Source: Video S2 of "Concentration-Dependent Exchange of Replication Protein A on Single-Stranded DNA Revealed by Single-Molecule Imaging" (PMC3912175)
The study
The authors use DNA curtains and total internal reflection fluorescence (TIRF) microscopy to watch purified Saccharomyces cerevisiae RPA on individual ssDNA molecules in vitro. There are no cells. Long ssDNA molecules are tethered to a lipid bilayer and aligned at nanofabricated chromium barriers; in most experiments, the other ends are also anchored to chromium.

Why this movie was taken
RPA-coated ssDNA is the substrate on which the recombinase Rad51 assembles. RPA-eGFP (green) was bound to the ssDNA and free protein was flushed away. Unlabelled wild-type Rad51 was then injected with 2.5 mM ATP, and flow was turned off. The caption gives 100 nM Rad51; the text also cites this movie beside a 750 nM example, so the concentration is uncertain. The DNA and Rad51 are not fluorescent; TIRF detects eGFP only near the slide surface. One panel. The methods give 100-ms images every 2 s for 10-15 min; no clock or scale bar is stated for this file.

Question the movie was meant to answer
How does the RPA-eGFP signal on the ssDNA behave over time after Rad51 is injected?

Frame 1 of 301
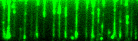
Each line is one or more long ssDNA molecules coated along their length by yeast RPA, the heterotrimer that protects single strands in the cell and melts their hairpins. RPA grips ssDNA through several DNA-binding domains, each of which can let go briefly while the others hold, so in other work it stays bound for a long time in protein-free buffer yet can be displaced by competing proteins. Rad51 is such a competitor: with ATP it nucleates on ssDNA and grows into a helical filament, the form that searches for homologous DNA during repair. The experiment asks whether incoming dark Rad51 evicts RPA-eGFP, how fast and how completely. Because free RPA was flushed out, lost RPA should not be readily replaced.

At the start, RPA still occupies the ssDNA. Many molecules carry signal from the bright upper edge, probably the tethering barrier, to a common lower level where bright spots probably mark the anchored ends. Their near-continuous signal suggests extended, well-coated strands, though gaps below the optical resolution would be missed. Other signals stop partway, perhaps on strands that are broken, unanchored or partly collapsed. Line brightness varies, probably with the number or compaction of strands. One frame cannot reveal whether Rad51 has begun to bind.

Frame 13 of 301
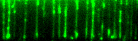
RPA still coats most of the ssDNA, and this interval, about 24 s if images are 2 s apart, shows no wave of eviction. Most strands keep signal from the barrier to the anchored end, with no dark tract that steadily widens. Their mean signal has nevertheless slipped to roughly nine-tenths of its starting level, which could be bleaching, the first displaced RPA, or both.

Individual strands brighten and fade much more than that, by roughly a third, from one image to the next and independently of their neighbours. One segment near one side nearly vanishes, returns for several images, then fades again. With free RPA flushed out, rebinding is an unlikely source of such gains. More probably, thermal motion carries flexible, RPA-coated ssDNA in and out of the thin evanescent field now that flow is off. The swings keep almost no memory between images, so the motion is faster than the sampling and a single dim image cannot be read as RPA loss.

Rad51 may not have arrived, or may be forming nuclei too small to show as gaps.

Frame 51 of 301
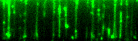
RPA still holds most of the ssDNA through this interval, about 76 s if images are 2 s apart, at about 85% of the starting strand signal, and Rad51 has not cleared the array. One strand near the middle changes lastingly and in one step: about 34 s into the movie, the signal on its lower third drops by more than four-fifths between two successive images. A Rad51 filament growing inward would need far longer, so a break or lost anchor, with the freed ssDNA recoiling, is likelier. The new end then stays at one level. With flow off, an untethered end should collapse farther toward the barrier, so the ssDNA probably caught on a second surface contact. That end repeatedly glows as a compact bulb, as loose ssDNA coiling there would. The faint signal below could be a second strand or residual RPA.

The neighbouring brightest strand loses much of the intense signal at its anchored end soon afterwards, also between two images, while the rest stays coated. Apart from brief returns it stays weaker there, probably because a slack or bundled segment came loose. Other strands brighten and dim reversibly, which again favours height changes.

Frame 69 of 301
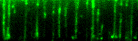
RPA still coats most strands through this interval, about 36 s if images are 2 s apart, but the coat's signal is thinning: averaged over strands it is now about three quarters of its starting level. The loss is too gradual to see between neighbouring images, where fluctuations of similar size reverse. No dark tract spreads along a strand as one growing Rad51 filament might produce. Scattered displacement at many sites or bleaching would both give such even dimming.

One strand near the middle carries a compact bright stretch near its anchored end in several images, then returns to weaker, more even signal. A fold or a neighbouring loose ssDNA segment probably entered the evanescent field and left or relaxed. A strand toward one side abruptly loses most of the bright spot at its own anchor and regains it only partly, probably because clustered RPA-ssDNA came loose there.

The shortened strand keeps the same end through the interval, which supports a break or lost anchor followed by a new surface contact, but its terminal bulb is gone in the latest image. Rad51 nuclei could be present below resolution.

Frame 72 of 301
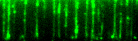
RPA remains on most of the ssDNA through this short interval, about 6 s if images are 2 s apart, and no strand shows a dark tract that opens and spreads as expected for a growing Rad51 filament. The brightest strand near the middle gains signal, most abruptly near its anchored end in the latest image. Without free RPA to rebind, this probably reflects local slack or coiling, or ssDNA moving closer to the surface. Several other strands brighten in the same image, so a slight focus or illumination change may contribute.

The shortened strand keeps its end at nearly the same place, and its terminal bulb returns, then weakens. Its earlier disappearance was therefore not lasting RPA loss; the loose end probably coils and relaxes, or changes height.

The strand at one edge dims over its length, but it has recovered from such dimming before, so displacement by Rad51 is still unproven.

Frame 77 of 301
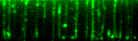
RPA still coats many strands after this roughly 10 s interval, at about two-thirds of the starting strand signal. Several dim in the latest image, including one near the edge of the array that was bright in the image before. Gradual filament growth from a single Rad51 nucleus would not be expected to clear a strand that abruptly. Movement away from the surface is likelier, superimposed on the slower loss.

The brightest middle strand has already lost its surge, consistent with transient slack or a height change rather than added RPA.

The shortened strand fades, partly recovers, then fades again and ends with an intense compact spot at its usual end. In the same image, a second compact RPA cluster appears below it at the anchor level, where the lost third of the strand used to end. Loose, coiled RPA-ssDNA from that lost third may have settled on the surface there, though a cluster arriving from elsewhere is also possible. No dark tract spreads steadily, so Rad51 takeover remains unproven.

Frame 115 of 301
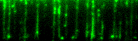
RPA is still visible on most of the ssDNA after roughly another 76 s, if images are 2 s apart, but the coat has thinned to between half and 60% of its starting signal. Even each strand's brightest images are now dimmer, at about three quarters of the starting level, which motion in the evanescent field alone would not predict. The decline is similar through the middle and lower parts of strands, so no single front is clearing them. Many scattered Rad51 nuclei, bleaching or both could do this.

The brightest middle strand loses about half its signal early in the interval yet still shows full-length RPA in later images. Another strand right of the middle keeps RPA mainly in its lower part, but it looked much the same at the start, so it is not good evidence for a filament advancing from the barrier.

Two neighbouring strands keep RPA-rich stretches near the barrier, perhaps folded ssDNA or a second, shorter molecule. The shortened strand's end reappears at the same level while the cluster below it stays at the anchor level, so these are two separate objects. A short strand near the barrier is almost gone in the latest image, but its loss is unconfirmed.

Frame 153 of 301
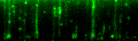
RPA keeps leaving the array. Over roughly 76 s, if images are 2 s apart, mean strand signal falls to about 40% of the start, and even the strands' brightest images reach only slightly more than half their early level. Fewer full-length strands remain and no dark front advances, as might be expected if Rad51 nucleates at many sites below resolution. Bleaching could contribute, so Rad51 is a probable cause, not a demonstrated one.

Two bright strands warn against counting every dim strand as cleared: one nearly vanishes along its middle, yet both are bright again at the end. Just right of the middle, the once-brightest strand changes differently. Near the end of the interval its upper half largely disappears, leaving a patch toward the anchor, which could mean local RPA loss or ssDNA that came loose near the barrier.

The cluster beneath the shortened strand leaves the anchor level about two-thirds of the way through and begins to wander up, down and sideways. Several images show it together with the strand's usual end, so it is not that end. It probably sits on a loose piece of RPA-coated ssDNA. The two RPA-rich stretches near the barrier persist.

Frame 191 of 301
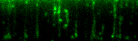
RPA coverage keeps falling over this roughly 76 s interval, to about a quarter of the starting strand signal. The two bright strands that had recovered by the last note weaken. The left one flickers at a steadily lower level. The right one holds its signal for over half the interval, then loses its bright stretch near the barrier between two images and soon fades below as well. So stepwise change is superimposed on diffuse thinning: a slack segment probably shifted, while many small Rad51 nuclei each removing some RPA could account for the rest.

Other RPA still comes and goes. A patch on a strand at one edge stays bright for about nine images, far longer than ordinary flicker, then vanishes within one or two, as if ssDNA had stuck briefly to the surface.

Near the middle, the wandering cluster climbs beside the two RPA-rich stretches and seems to touch one. In some images a thin tail or loop joins it to the shortened strand, so it probably rides on loose ssDNA attached there. The shortened strand itself fades and reappears as a curved segment with a spot at its usual end. The RPA-rich stretches persist, perhaps as folded or clustered RPA-ssDNA that Rad51 invades slowly.

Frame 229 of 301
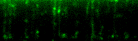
RPA now survives mainly as scattered patches, at about 15% of the starting strand signal, as expected if Rad51 is taking over the ssDNA from many sites. Of the two formerly bright strands, the left one flickers and ends visible mainly near its ends, while the right one, after being nearly dark in many images, ends with thin, nearly full-length RPA. Takeover is therefore incomplete even on strands that often look empty. Height changes are superimposed on the RPA loss, and bleaching may still contribute.

The two RPA-rich stretches near the barrier shorten at times but remain the most durable signals. Folding or clustering may shield this RPA from Rad51. Spots also persist near many anchors, where some eGFP could simply be stuck to the surface.

The curved segment near the middle disappears. The wandering cluster comes down from beside the RPA-rich stretches to near the anchor level, then keeps moving up and down. In one image it lies just below a second spot at the shortened strand's usual end. This fits a cluster carried on a flexible tether better than one fixed to the surface.

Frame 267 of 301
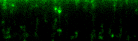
RPA loss slows. Over this interval, about 76 s if images are 2 s apart, mean strand signal falls only slightly, to about an eighth of the start, and most visible RPA lies in short segments and compact spots. What remains is probably the RPA that Rad51 removes slowly, although the faintest signal may also fall below the display's black level.

Strands that look empty are not. One left of the middle shows nearly continuous RPA in scattered images, often dark in the next, before ending with a faint lower stretch. The strand that had kept thin full-length RPA also flickers, and shows little by the end. Their dark images therefore do not mean complete eviction.

The two RPA-rich stretches near the barrier repeatedly appear merged, then separate, as flexible neighbouring strands might on contact. They persist, again suggesting compact RPA-ssDNA that Rad51 removes slowly.

The mobile cluster stays mostly between the anchor level and the shortened strand's former end, a span matching the third of the strand lost earlier, and a faint strand once links it toward the barrier. It is probably coiled RPA-ssDNA at the tip of that loose segment, though the link is too faint to be sure.

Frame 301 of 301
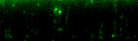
By the end of the movie, RPA has lost most of its continuous coat but not all of its hold on the ssDNA. Over this last interval (about 68 s if images are 2 s apart), the small remaining strand signal still falls, to less than a tenth of the start. A strand toward the right shows thin, nearly full-length RPA in scattered images and is dark between them, and another is briefly visible from near the barrier almost to its anchor. Sparse RPA therefore probably remains on strands that often look dark, perhaps between Rad51 filaments.

The mobile cluster near the middle climbs from near the anchor level until it almost reaches the two RPA-rich stretches, then moves back down over the last images. That excursion fits coiled RPA-ssDNA on a flexible tether.

The two RPA-rich stretches end as compact spots and keep over half the signal they had in mid-movie, while the rest of the same strands keeps about a quarter. If eGFP bleaches equally in both, bleaching alone cannot explain the loss along the strands. Patchy thinning without an advancing front fits Rad51 nucleating at many sites and displacing most RPA within minutes, but Rad51 itself is never seen.

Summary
RPA coats ssDNA through several domains that can let go one at a time, which makes it stable yet displaceable. Rad51 with ATP assembles filaments on the same strands. With free RPA flushed out, lost RPA-eGFP should not be readily replaced.

If images are 2 s apart, the movie lasts about 10 min. RPA begins as near-continuous coats, and its signal falls from the start without a clear onset: to about three quarters by frame 69, roughly half by frame 115 (about 4 min), a quarter by frame 191 and under a tenth at the end. Strands also flicker strongly and independently from image to image, probably by moving through the evanescent field with flow off, which hides the decline between neighbouring frames. Each strand's brightest images fade too, so motion is not the whole cause.

The middle and lower parts of strands dim together, without an advancing dark front. One strand loses its lower third between two images at about 34 s, probably through a break or lost anchor. A compact RPA cluster later appears below it and, from frame 141 or so, wanders as if on a flexible tether. Two RPA-rich stretches near the barrier outlast nearly everything else. Invisible Rad51 nucleating at many sites is the probable cause of the general loss.

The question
After Rad51 injection, the RPA-eGFP signal falls progressively and unevenly over minutes. About nine-tenths of the strand signal is lost, but some RPA persists. Frames 1, 69, 115, 191 and 301 show the sequence: continuous coats, dimmer coats, patches, then residual spots and thin stretches.

The movie answers how the signal behaves clearly, but only partly shows why. Rad51 is unseen and its arrival time is unmarked. Diffuse glow near the barrier also falls, so bleaching or focus may contribute. Two comparisons argue against bleaching alone. From frames 101-120 to the end, the two RPA-rich stretches keep over half their signal while the rest of the same strands keeps about a quarter. In the paper's Video S1, an RPA-eGFP curtain whose caption mentions no Rad51, typical strands lose only about 10% over 151 images, although its timing and exposure are not stated. A minutes-long loss is plausible: in a similar assay with nematode proteins, 500 nM RAD-51 alone displaced RPA-eGFP with a half-time near 10 min (PMC7941204). Saturated early frames, a clipped black level and reversible dimming mean that neither a displacement rate nor a final bound fraction can be read directly.

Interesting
1. RPA near the barrier on two neighbouring strands outlasts most other RPA, ending as compact clusters. Folded or clustered RPA-ssDNA may resist Rad51. Persistence is clear; the cause is uncertain. More eGFP stays visible longer but should not bleach by a smaller fraction. Compare cluster lifetimes with and without Rad51, under flow or after high salt to disrupt secondary structure.

2. Thin, nearly full-length RPA signal returns in scattered late images on strands that looked dark. Sparse RPA may remain trapped between Rad51 filaments or within them. I am moderately confident that RPA remains, but not where. Two-colour imaging with labelled Rad51, single-molecule counting and later addition of Rad52 could test this.

3. Strands flicker, and a loose segment curves and seems to carry a wandering cluster. In an optical-trap assay, tension on the ssDNA falls as RAD-51 filaments form (PMC7941204), so filament growth might add slack to doubly anchored strands and increase motion. This is a guess, because fluctuations begin early. Measure fluctuations with and without Rad51, and restore flow briefly to reveal hidden RPA.

